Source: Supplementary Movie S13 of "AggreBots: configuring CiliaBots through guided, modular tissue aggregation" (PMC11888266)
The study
The authors grow small spheroids (building blocks, CBBs) from human airway basal stem cells, let them aggregate in chosen arrangements, and mature them into tissues with cilia on the outside. They ask how shape and the placement of active cilia relate to 2D locomotion.

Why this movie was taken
It is one of a set comparing all-non-diseased and hybrid tissues. This one is a triangle-type aggregate of one non-diseased CBB and two CBBs from a donor with primary ciliary dyskinesia (CCDC39 mutations, immotile cilia). Mature tissues (21–28 days) were placed in flat-bottom wells and recorded in transmitted light at 5 frames per second; the movie's playback speed is not stated. Left: the recording alone. Right: the same recording with a tracking overlay. The overlay traces the centroid and draws centroid-to-vertex segments every 30 s of recording, green for the non-diseased domain and red for the dyskinesia domains. No clock or scale bar is visible.

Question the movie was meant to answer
Does this hybrid tissue change position or orientation over time, and if so, in what pattern?

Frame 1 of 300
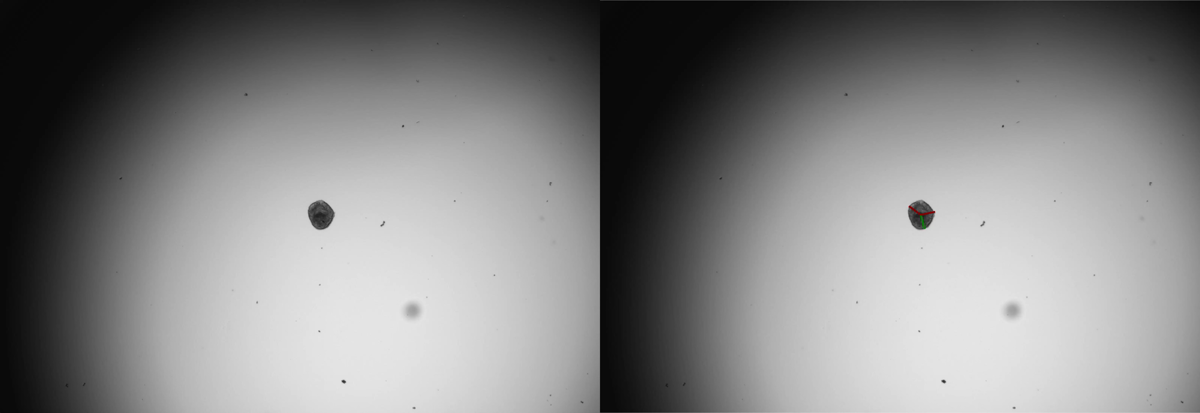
This tissue is a small fused epithelial body made of three airway spheroids, one able to propel itself and two probably acting as passive load. Basal stem cells in such spheroids give rise to multiciliated cells, whose cilia here face outward into the medium. In a normal cilium, dynein motors slide neighbouring microtubule doublets and bend the axoneme, and many cilia beating together push fluid along the surface, driving the tissue the opposite way. CCDC39, with CCDC40, is known to form the ruler that sets the 96-nm repeat along the doublets. In patients lacking it, inner dynein arm and nexin-link components are missing from the axoneme and the doublets are disordered [PMC11274998]. Such cilia are often described as stiff, rapid and ineffective; this donor's are reported as immotile.

The experiment therefore confines thrust to about one third of the body. Off-centre thrust could turn the tissue, while thrust aligned with the centroid could carry it straight; drag against the well floor could modify either.

At the start, the three spheroids have merged into one compact, slightly tapered body with a continuous outline, so the domains cannot be told apart by shape alone. The overlay assigns the non-diseased domain to the tapered end and the dyskinesia domains to the two broader shoulders. Individual cilia are not resolved, and one frame cannot show whether the tissue is moving, so beating must be inferred from later displacement or rotation.

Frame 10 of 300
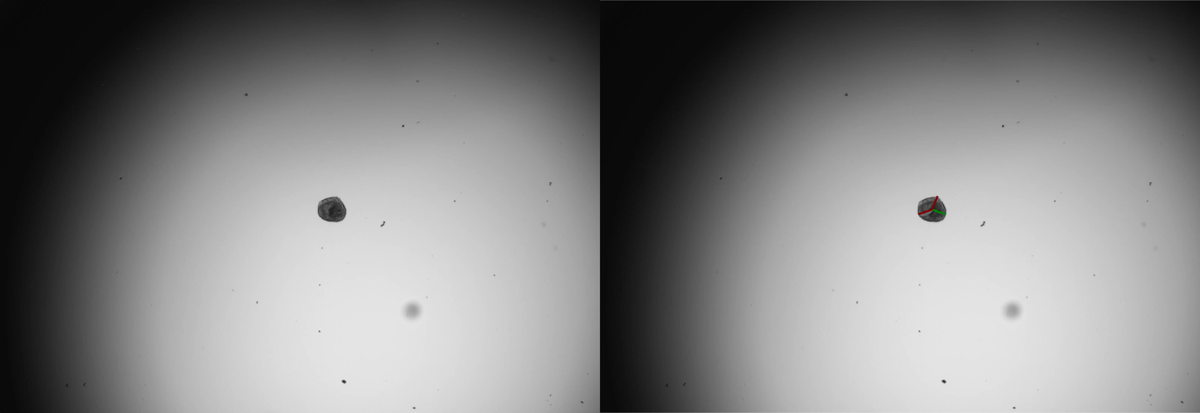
The tissue is propelling itself, turning as it travels along a curved path. Over this interval, the fused body moves by a little under half its own width and rotates roughly 60° counterclockwise, carrying the non-diseased domain from one side round to the next. Both motions proceed steadily, with no visible pause or reversal. Debris on the well floor stays put, which rules out stage drift. It cannot exclude gentle flow, because two blurred, probably suspended specks far off toward the well edge creep along, but flow alone would not readily produce such steady turning, so thrust from the tissue's own cilia is favoured.

The geometry fits off-centre thrust. The tissue does not lead with its non-diseased end; that domain rides at the front-right, the outer side of the curve, as the body veers left. Beating there probably drives fluid backward along that flank, producing forward force and a counterclockwise torque, while the dyskinesia domains mainly add drag. Uneven drag on the well floor could also contribute to the turn. The outline changes only slightly beyond its rotation, so the three spheroids move as one mechanically coupled body.

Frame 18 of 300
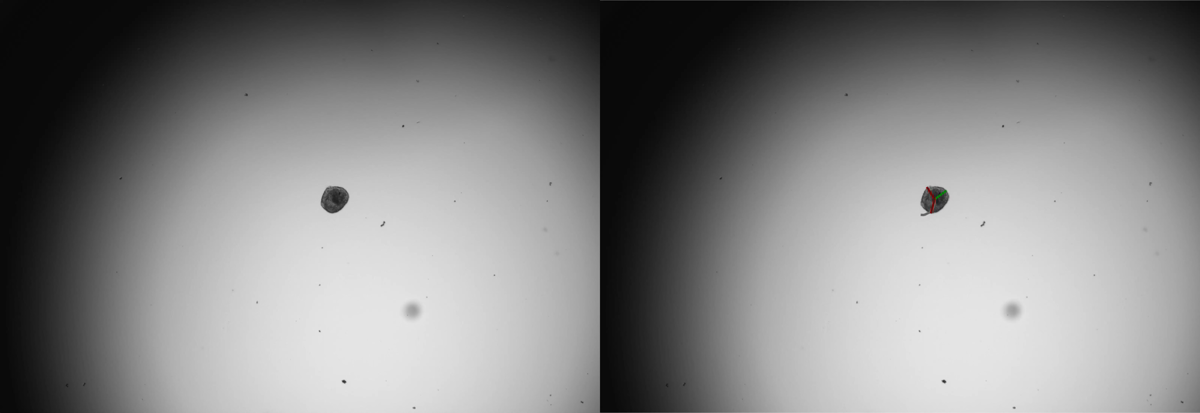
The tissue keeps swimming along a left-hand curve, so its cilia are still supplying thrust. At this scale viscosity should halt a passive body almost at once, and stationary floor debris still rules out stage drift. The fused body advances about 0.4 of its width while rotating a further 50–55° counterclockwise, without a clear stop or reversal.

Its heading turns left by roughly the same angle as the body rotates, and the non-diseased domain stays on the front-right, outer side of the curve. This supports a propulsive force fixed in the body's own frame: the active cilia are probably arranged in a stable pattern, and their push turns as the tissue carries them round. A steering cue or gradient in the medium would not readily produce this coupling. If the beat persists, the tissue should trace a tight loop, about one body width across. Floor drag could still add to the torque, and the overlay alone cannot show which cilia are beating.

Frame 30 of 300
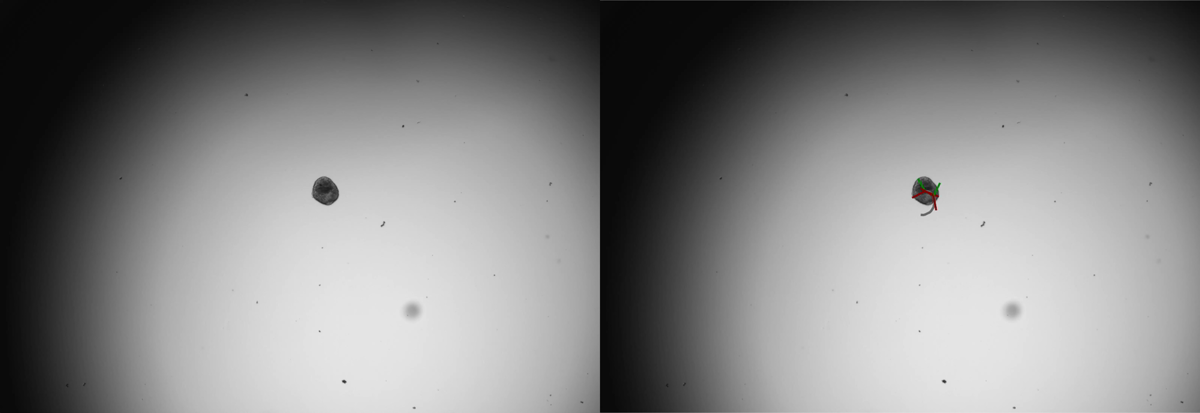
The tissue is still driving itself round the same tight left-hand curve, so the cilia's push and its off-centre placement have both held. The fused body moves a little under half its width while rotating roughly 80–90° counterclockwise. Its heading swings by a similar angle, and the non-diseased domain again stays at the front-right.

The loop predicted earlier is now more than half closed. After somewhat over half a turn in total, the centroid lies almost 0.9 of a body width from its start, across a hook-shaped track, so the loop is probably slightly under one width across. Such a small circle means the active cilia's torque is large relative to their net forward force, as expected from one side of a compact body.

Translation per frame falls by roughly a quarter during this arc while turning keeps its pace. A shift in the balance among active cilia could do that, as could a push from the surroundings that now opposes the heading; evenly weaker beating should have slowed the turning as well.

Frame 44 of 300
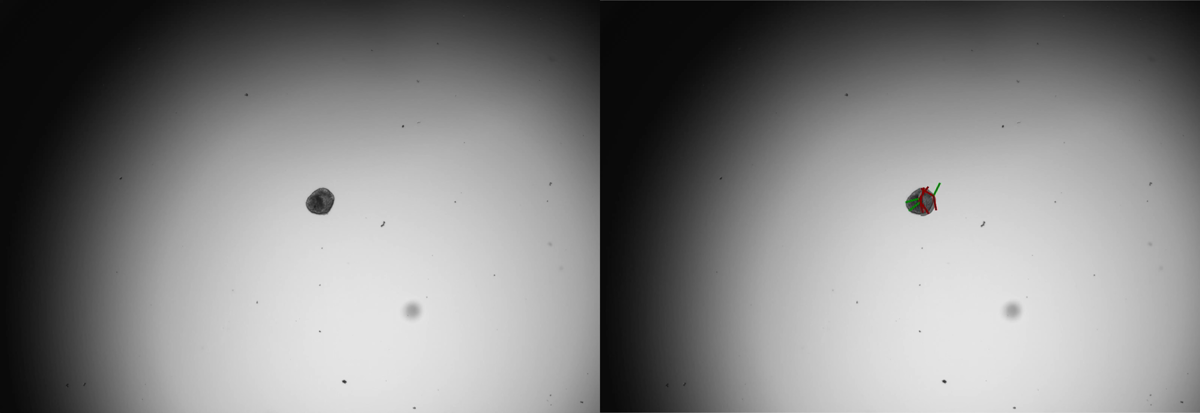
The tissue is completing the loop predicted earlier, so its cilia are still driving both rotation and travel. The fused body advances just under half its width and turns roughly 95° counterclockwise. Its heading swings left by a similar angle, and the centroid is now only about half a body width from its start after a total rotation of around 290°. The non-diseased domain remains on the front-right, outer side, and turning shows no reversal. Repeating this relation through most of a revolution strengthens the case for thrust fixed to the body.

Travel per frame bottoms out early in this interval, at roughly two-thirds of its initial value and with the heading almost opposite to the starting one, and is already recovering by the end. Rotation has not slowed at all. Steady torque argues against generally weaker beating or more floor drag, which should reduce turning too. A changed balance among the active cilia, or a weak push fixed in the dish that now opposes the tissue, fits better. Unequal speeds round the circle would keep the path from closing on itself.

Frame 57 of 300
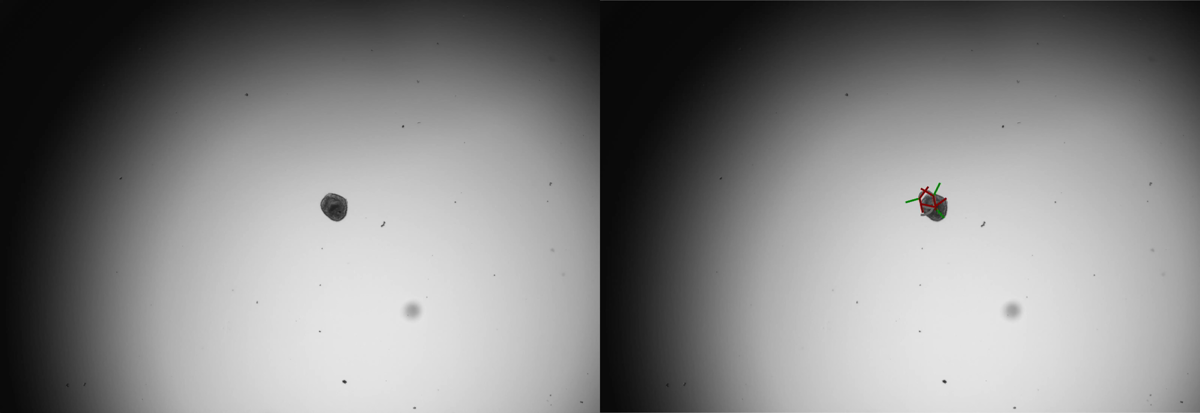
The tissue's cilia are still driving it round with undiminished torque. The fused body travels slightly more than half its width and rotates roughly 90–100° counterclockwise, and travel per frame has recovered towards its initial value as the heading comes back round to its starting direction. That argues against a progressive loss of beating. The dip belonged to one part of the loop and was probably a temporary change in the balance of ciliary output, or a weak outside push that opposed the tissue there.

The heading again bends left as the body turns, with the non-diseased domain on the right, outer side. The tissue has now made about one full revolution, and its track curls back towards earlier centroid positions without meeting the start: on completing the turn it lies a little over 0.4 of a width away. Thrust that rotates with the body largely cancels over a complete turn, so steady beating can produce vigorous motion but little net transport. Whether this gap is a one-off or the first step of a drift should show over the next turn.

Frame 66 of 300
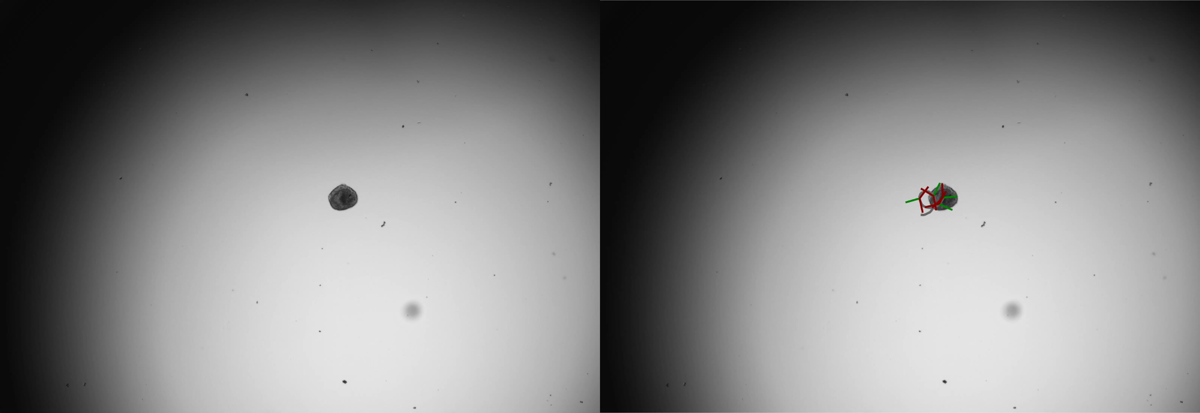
The tissue has begun a second turn with its cilia still driving both travel and rotation, but this turn probably won't retrace the first. The fused body advances a little under half its width while rotating roughly 55–60° counterclockwise, with no pause or reversal. The non-diseased domain again stays on the front-right as the heading bends left, so the thrust pattern remains fixed to the body.

Travel per frame is now close to its initial value, further evidence that the earlier slowing was temporary, while rotation is no faster than before. More travel per degree of turn makes a slightly wider arc, and the centroid now seems to lie just outside the earlier marked positions, on the side toward which the body is moving. Small fluctuations in ciliary force, its balance around the centroid, or floor contact could therefore displace successive loops. One partial arc cannot distinguish such a wobble from sustained drift of the orbit.

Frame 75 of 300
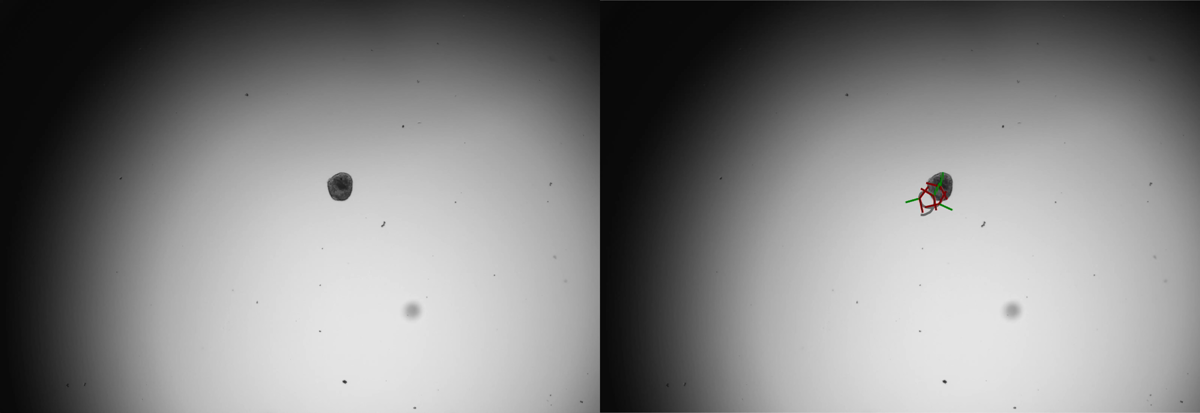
The tissue's cilia are still carrying it round, and this part of the second turn has moved it further outside the first loop instead of bringing it back over the old track. The fused body advances about 0.4 of its width and rotates roughly 65° counterclockwise, with no pause or reversal. Its heading bends left as it does so, and the non-diseased domain again rides at the front-right, so the thrust pattern still appears fixed to the body.

Rotation has kept its pace while travel begins to ease towards the end of the arc. The offset from the first loop needs no large change in ciliary output: the first turn already closed about 0.4 of a width from its start, and this arc starts from that displaced position. With about two-fifths of the second turn done, the heading has begun to swing back; whether the offset grows or cancels will distinguish sustained drift from wobble.

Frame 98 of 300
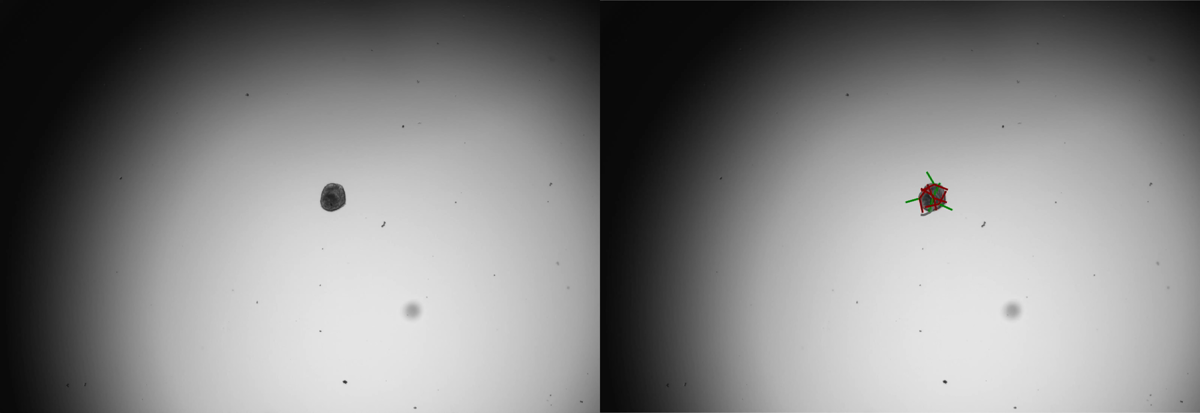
The tissue's cilia have carried it round the return side of its second turn, so it again covers much of the earlier marked track, yet the loop itself has moved. The fused body rotates roughly 170–175° counterclockwise and follows an arc a little over 0.8 of a body width long. Because its heading swings right round to the opposite direction, net displacement is only about half a width. The second turn is about nine-tenths done, and at the same body orientation one turn earlier the centroid lay about 0.45 of a width further back. The overlap comes from loops wider than the step between them, so it does not mean the tissue has returned.

Travel per frame drops to a little over half its recent peak midway through the arc, while the tissue heads back toward the first loop, then recovers; rotation keeps its pace. The first turn slowed at almost the same heading. Steady torque with heading-linked travel suggests a weak push fixed in the dish on top of thrust fixed to the body, though two slow stretches could still coincide by chance.

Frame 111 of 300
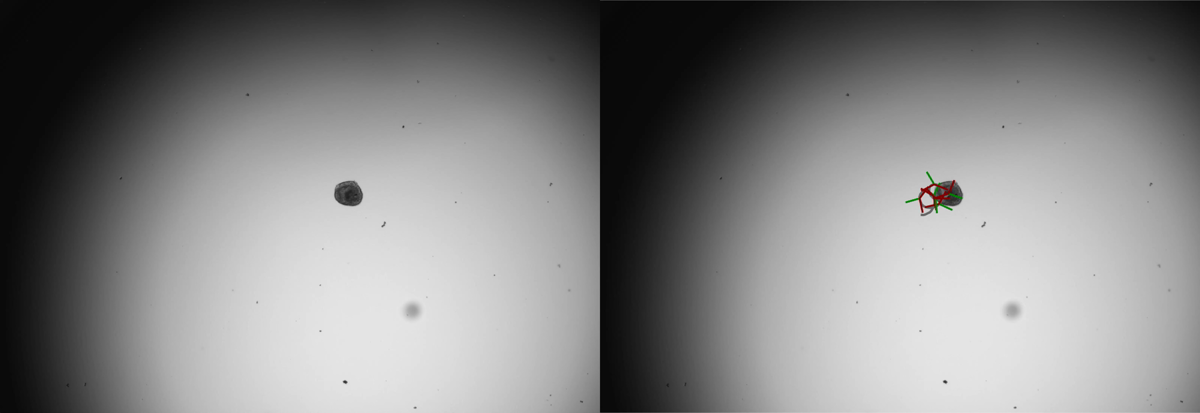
The tissue's cilia have completed the second turn and started a third, and the loop has closed in a new place. The fused body travels about 0.6 of its width and rotates roughly 90–95° counterclockwise, while its heading swings left through a similar angle, with no pause or reversal. Thrust and torque still appear fixed to the body.

The tissue now sits partly beyond the marked positions of the first loop, about 0.4 of a width ahead of where it was at the same orientation one turn earlier, so the orbit is shifting. Travel per frame is about a third greater than in the previous interval, with rotation slightly slower, so this arc is wider. Thrust cancels over a turn only if its strength and the turning rate stay constant; pushing harder, or being helped along, at one heading leaves a net step. Random changes in beating or contact would make that step wander, whereas an uneven or tilted floor or a weak flow would repeat its direction. The second step resembles the first in size and direction, which leans toward a repeated bias.

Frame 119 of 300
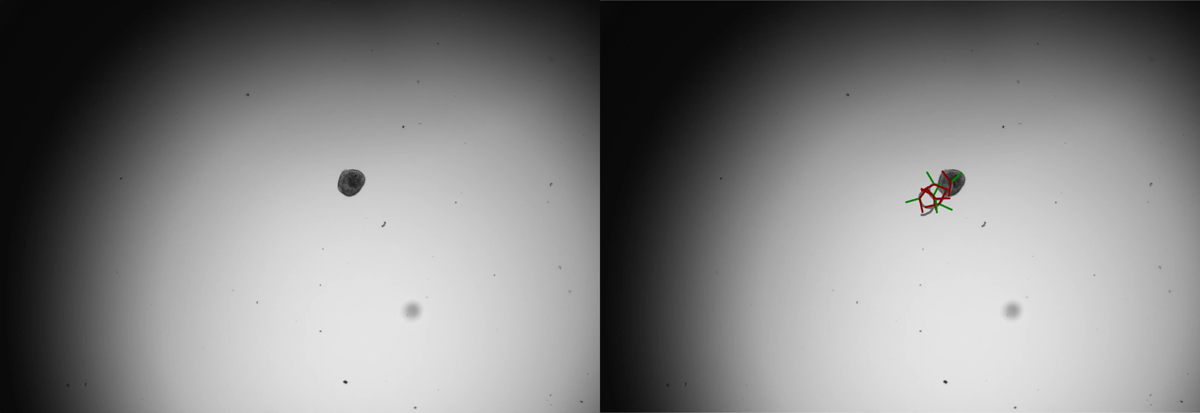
The tissue's cilia have carried it about a third of the way through its third turn, and the loop stays away from where it began. The fused body advances about 0.4 of its width and rotates roughly 60° counterclockwise, smoothly and without reversal. Its heading bends left by a similar angle, with the non-diseased domain still at the front-right, so force and torque remain coupled to the body.

Travel and rotation per frame are both slightly above the previous interval's, giving an arc of ordinary curvature, yet the body now lies mostly outside the earlier marked positions and about 0.4 of a width ahead of where it was at this orientation one turn before. A centre displaced during earlier arcs would stay displaced under steady beating, because nothing in body-fixed propulsion pulls the tissue back. That supports a shifted orbit over a passing wobble. Random variation in thrust or floor drag, or a weak directional bias, could have caused the step; only further turns can distinguish them.

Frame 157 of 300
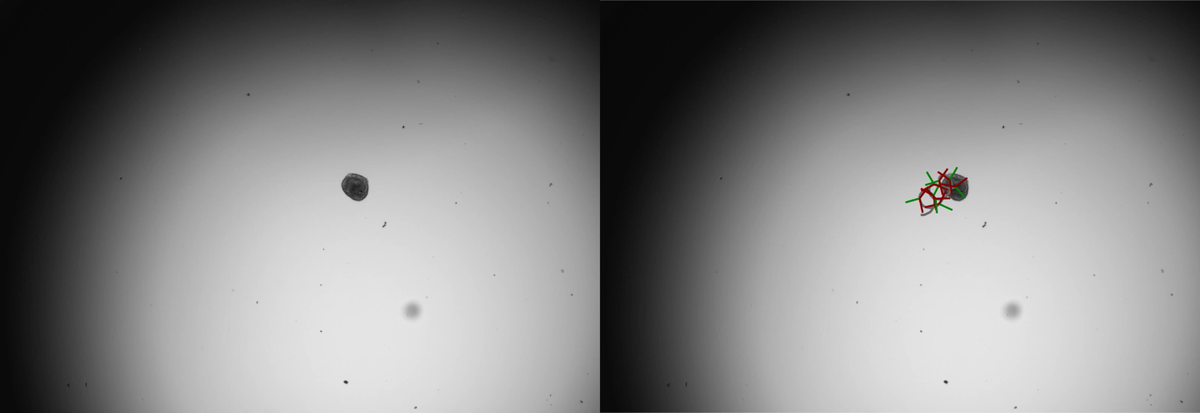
The tissue's cilia drive it through the rest of a third turn and just into a fourth, and the orbit moves on again. The fused body rotates roughly 265–270° counterclockwise and follows an arc about 1.4 body widths long, yet ends only about 0.2 of a width from where this interval began, because body-fixed thrust largely cancels as its direction swings round.

Progress is uneven. Travel per frame falls to about half while the tissue heads back toward the first loop and round its near side, then recovers as it heads away again. Rotation shows no comparable drop, so the slow stretch curves more tightly and brings the tissue only part of the way back; the third turn leaves it about 0.6 of a width beyond the second. This is the third turn to slow at nearly the same heading, which a drifting fluctuation in ciliary output would not do readily. A sloping floor or weak bias in the medium would. Debris on the floor remains still, but if stuck there it would not reveal a gentle flow.

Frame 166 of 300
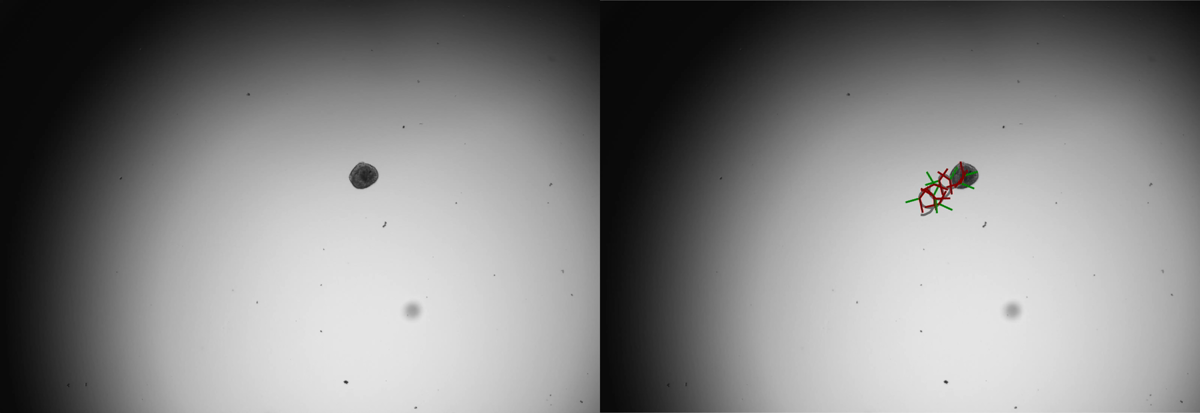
The tissue's cilia are driving the outward run of its fourth turn and pushing the orbit further out. The fused body advances about half its width, smoothly and without pause, while rotating roughly 65–70° counterclockwise, and its heading bends left by a similar amount. Force and torque therefore still appear fixed to the body.

Travel per frame slightly exceeds its initial value, and the tissue now lies beyond the earlier marked positions, on the side to which the orbit has been shifting. Each of the four turns has now been fastest at nearly this heading, along the shift, and the three completed turns were slowest heading the opposite way. Such pairing favours a weak directional bias, perhaps a gentle flow or a tilted floor, over random changes in beating. A slower return on the next arc, at the headings that were slow before, would strengthen that explanation.

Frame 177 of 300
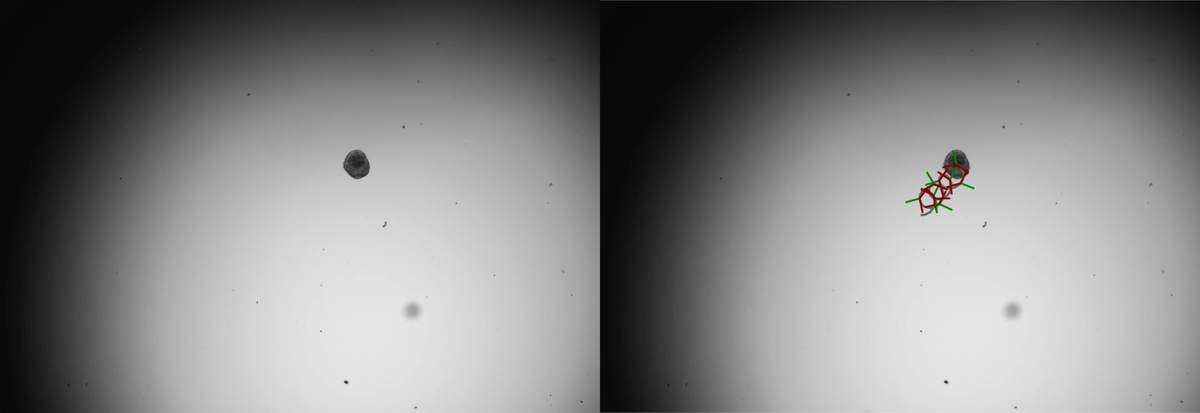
The tissue's cilia are turning it out of its outward run and into the start of a return arc, with travel easing while rotation holds. The fused body moves slightly under half its width and rotates roughly 80–85° counterclockwise without pause. Its heading bends left by about 75°, and the non-diseased domain stays at the front-right, so thrust still appears to turn with the body.

Travel per frame averages about four-fifths of the previous interval's and declines by roughly a third during this arc, whereas rotation per frame is almost unchanged. Uniformly weaker beating should reduce both. A gentle flow would alter translation with heading but spare rotation, so the pattern fits a weak bias; a shifted balance among active cilia could also do this. The fourth turn is now half done, and the heading has swung past square to the drift, so the slowest part of the return should follow.

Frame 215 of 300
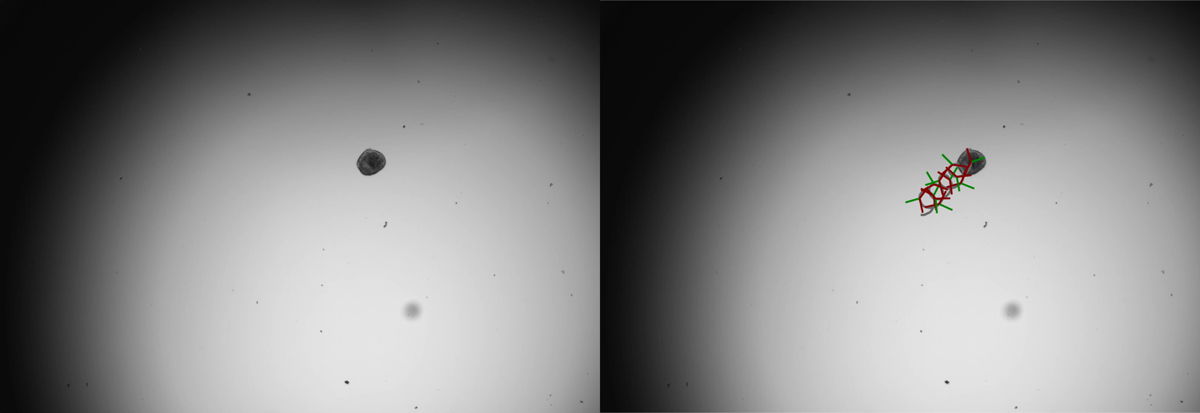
The tissue's cilia carry it through the second half of a fourth turn and over a quarter of the way into a fifth, and the return arc is slow, as a directional bias predicted. The fused body rotates roughly 270–290° counterclockwise along a path about 1.6 body widths long, yet ends only about half a width away, again beyond the earlier marked positions.

Travel per frame is lowest as the tissue heads back toward the first loop and rounds its near side, then more than doubles as it swings outward. Rotation stays near 7° per frame, with at most a slight rise late on. Ciliary torque therefore seems nearly steady while translation varies with heading. That favours a gentle flow, or settling down a slightly tilted floor, adding to body-fixed thrust. Local floor drag now looks less likely, because it should slow turning too. The speed difference is larger than the mean drift alone would produce, so changes in the balance of ciliary thrust probably contribute.

